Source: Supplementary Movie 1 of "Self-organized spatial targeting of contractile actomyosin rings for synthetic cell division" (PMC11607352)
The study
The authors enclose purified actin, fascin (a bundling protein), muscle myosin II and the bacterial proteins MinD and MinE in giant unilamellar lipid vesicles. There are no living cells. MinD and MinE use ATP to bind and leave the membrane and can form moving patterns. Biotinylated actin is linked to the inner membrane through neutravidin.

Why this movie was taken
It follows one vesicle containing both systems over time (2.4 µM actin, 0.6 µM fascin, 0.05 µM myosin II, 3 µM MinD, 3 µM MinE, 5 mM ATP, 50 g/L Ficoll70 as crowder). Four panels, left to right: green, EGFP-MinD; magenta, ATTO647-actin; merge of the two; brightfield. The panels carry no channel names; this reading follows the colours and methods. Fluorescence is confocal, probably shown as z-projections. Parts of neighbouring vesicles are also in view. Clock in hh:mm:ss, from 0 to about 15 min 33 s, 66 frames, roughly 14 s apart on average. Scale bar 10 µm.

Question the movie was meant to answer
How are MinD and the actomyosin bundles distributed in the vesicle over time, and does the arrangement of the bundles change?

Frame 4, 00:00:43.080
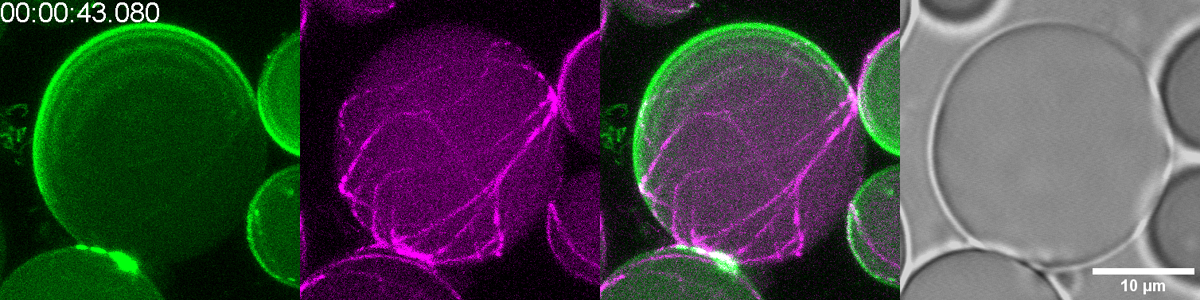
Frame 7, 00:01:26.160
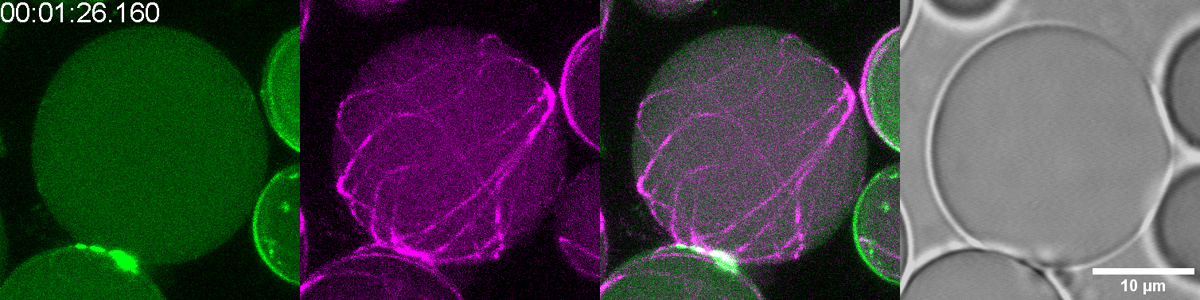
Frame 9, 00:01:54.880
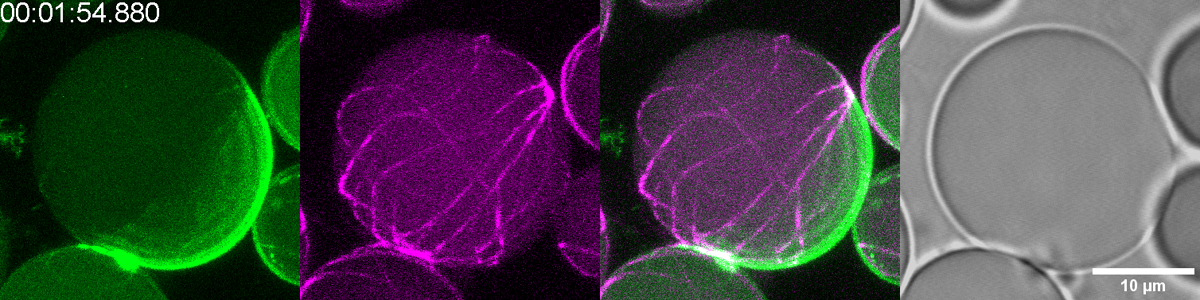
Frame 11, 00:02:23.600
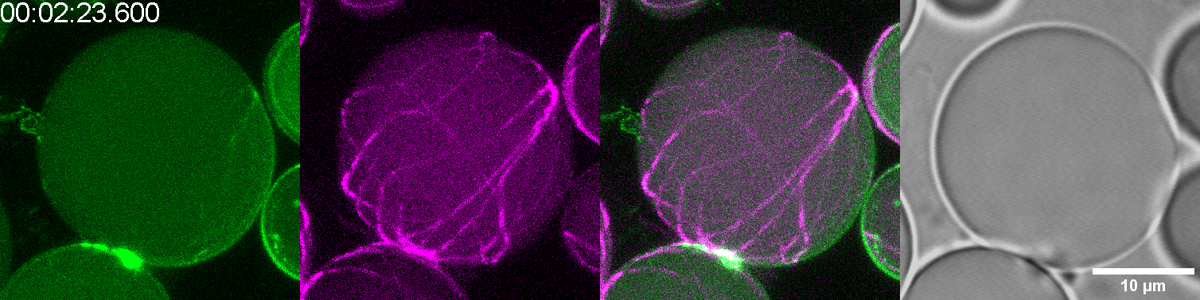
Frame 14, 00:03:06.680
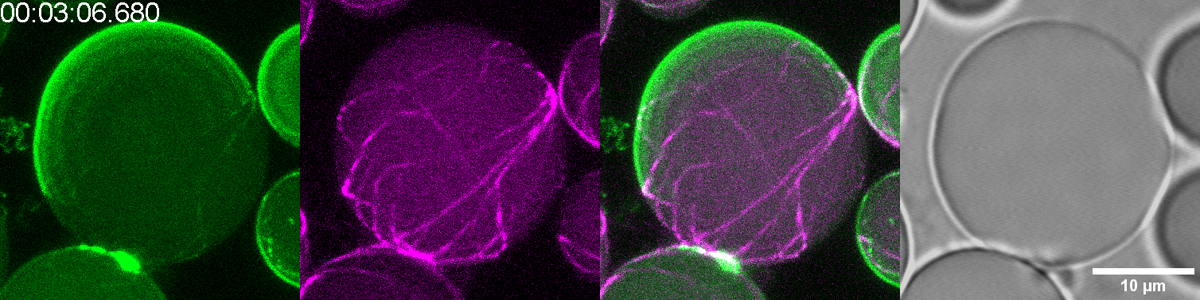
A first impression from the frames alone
MinD alternates between poles across intervals with no visible membrane MinD, so something else stores which pole comes next. Seen: 11 caps in a row alternate upper/lower, with first sightings near 43, 115, 187, 258, 301, 402, 459, 546, 603, 718 and 847 s. Several are separated by fully lumenal intervals, the longest about 761-833 s, yet the next cap always forms on the roughly opposite side. Established: in textbook pole-to-pole oscillation a new polar zone often grows as the old one shrinks, and leftover MinE delays rebinding. Inference: the memory must outlast visible membrane MinD by up to about 72 s. Displaced actin has the wrong sign for this memory, because pushing actin off a pole should make that pole easier to bind again, not harder. Slowly leaving MinE, a faint MinD remnant on the membrane, or a lumenal nucleotide-state gradient fit better, although a gradient should even out by diffusion within seconds to tens of seconds.

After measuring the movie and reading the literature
Protein caps switch sides even after pauses
In one artificial vesicle the bacterial protein MinD formed caps on alternate sides 10 times out of 10, and in 7 of those switches it first left the membrane as far as the movie can show, so something not visible here, untested but perhaps its partner MinE, must keep the order.

What cannot be tested comes first. MinE is dark, no MinE mutant or actin-free movie is available, and none of four other movies repeats the effect. What holds the order of the poles is therefore inference, from one vesicle.

The observation itself holds. MinD formed eleven caps in 15.5 minutes and changed between the upper-left and lower side in 10 of 10 switches. Cap centres move 98-165 degrees in the image plane: roughly, not exactly, opposite.

In 7 of 10 switches there are settled frames without a cap; the longest are frames 46-50 and 55-59. In the other 3 the old cap runs into the new one, as in the textbook. EGFP in the lumen returns to 0.97-1.02 of its plateau in settled pauses, from about 0.7-0.87 in most full-cap frames. This excludes a hidden full cap, yet weak starting caps occur with the lumen at 0.98. I therefore divided the projected interior into 36 cells: five of five starting caps stand out by 13-46%, while pause frames vary by at most 5.1%. A fading remnant like that of frame 16 would still escape.

The MinD left behind decays with an apparent time of 6-11 s after 5 of 5 upper caps and 8-11 s in the early steps of 3 lower caps, then falls below 2.6-5% of cap signal. Total luminal MinD keeps no tilt related to the last pole. Visible MinD thus does not carry the order, but a few percent of MinD could.

The best reading is that a vacated pole stays refractory, perhaps because MinE lingers there. Some measurements do not help it. Lower caps return after 143, 144, 144 and 172 s, but upper caps after 115-244 s. The coming pole brightens before two caps, dims before another, and the old pole brightens late in two pauses. None of these is used as support.

In Movies 2 and 3 new caps grow while old ones fade; Movies 5 and 6 are irregular. The paper's Fig. 1d kymograph already plots this vesicle's bands and gaps, and Supplementary Fig. 2b shows regular alternation without obvious long gaps. I found no comment on pauses.

The idea is in print. PMC5473585 says substantial MinE lingering would prevent reattachment at the same pole and enforce pole-to-pole oscillation, while doubting that it is the main cause; MinE persistence is in the models of PMC3854456 and PMC9177070. What remains is a number from one vesicle: seconds for visible MinD, about a minute for the order. This is a new case of known behaviour.

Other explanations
1. MinD/MinDE remnant or weak seed below the floor, about 30%. For: a few percent cannot be seen and a cap rises within 1-2 frames; the next pole's rim/lumen ratio crept up in two long pauses (0.908 to 0.985, frames 47-50; 0.778 to 0.823, frames 57-59). Against: it fell in frames 36-38 (0.896 to 0.881), noise is about 0.02, the OLD pole also rose at the end of two pauses (0.905 to 0.935, frames 58-59; 0.839 to 0.96, frames 63-66); exponential extrapolation gives under 0.5% after 60 s, but slower tails are untested.
2. Luminal gradient of nucleotide state, about 5%: total MinD shows none; nucleotide state is invisible.
3. Actin, about 5% as the memory: untestable, no actin-free movie. Bundles may fix the axis or bound compartments without saying which side is next.
4. Hidden cap, under 5% for settled frames: opposed by lumen recovery and by the cell test, which detects 5 of 5 onset caps at 13-46% against at most 5.1% in pauses. Membrane outside the stack, if weakly covered, or a cap shorter than 14 s is not excluded.
5. Chance: 0.001 per sequence.
6. Duplicate frames or drift: all 65 successive green frames differ by at least 14 grey levels on average; circle fitted per frame.

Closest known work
Nearest: PMC5473585 (opened, passages). Same: substantial MinE lingering 'would prevent reattachment of MinD at the same pole and thereby enforce pole-to-pole oscillations'. Differs: cell-shaped chambers, no blank pauses in passages read, and it doubts this is the main cause. Left as new: only the numbers in one vesicle, order kept across about a minute while visible MinD decays in 6-11 s.
PMC3854456 (opened, passages): model with MinE remaining after MinD detaches. Differs: theory and E. coli.
PMC9177070 (opened, passages): standing and travelling waves in droplets; model has MinE persistence and nucleotide exchange; standing-wave period 54 s. No pause test in passages read.
PMC6823393 (opened, passages): pulsing, pole-to-pole and circling in liposomes with membrane and lumen traces. No memory question in passages read.
PMC6667215 (opened, passages): pulsing between lumen and membrane turns into pole-to-pole oscillation; MinE at both wave tails.
PMC8175580 (opened, passages): antiphase oscillation of facing membranes coupled through the bulk, another route to alternation.
A MinDE toggle-switch paper by Vecchiarelli et al. (reference 29 of PMC5473585) was searched for, not found and not read.

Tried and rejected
Pre-cap rise at the next pole as a predictor: up in two long pauses, down in frames 36-38, and the old pole also rose in frames 58-59 and 63-66; dropped. Two independent pole clocks: lower regular, upper not (115-244 s); dropped as evidence. Luminal asymmetry as memory: none lasting. Luminal mass balance as sole proof of blankness: insufficient, because weak caps coexist with lumen 0.98; supplemented by the cell test, whose own limit is that a frame-16 remnant gives 4.5%, within the pause range. Right-hand neighbour vesicle: cut by the frame and moving, unusable. Fixed circle in Movie 3 loses the vesicle after about frame 36. Cap amplitudes: clipped.

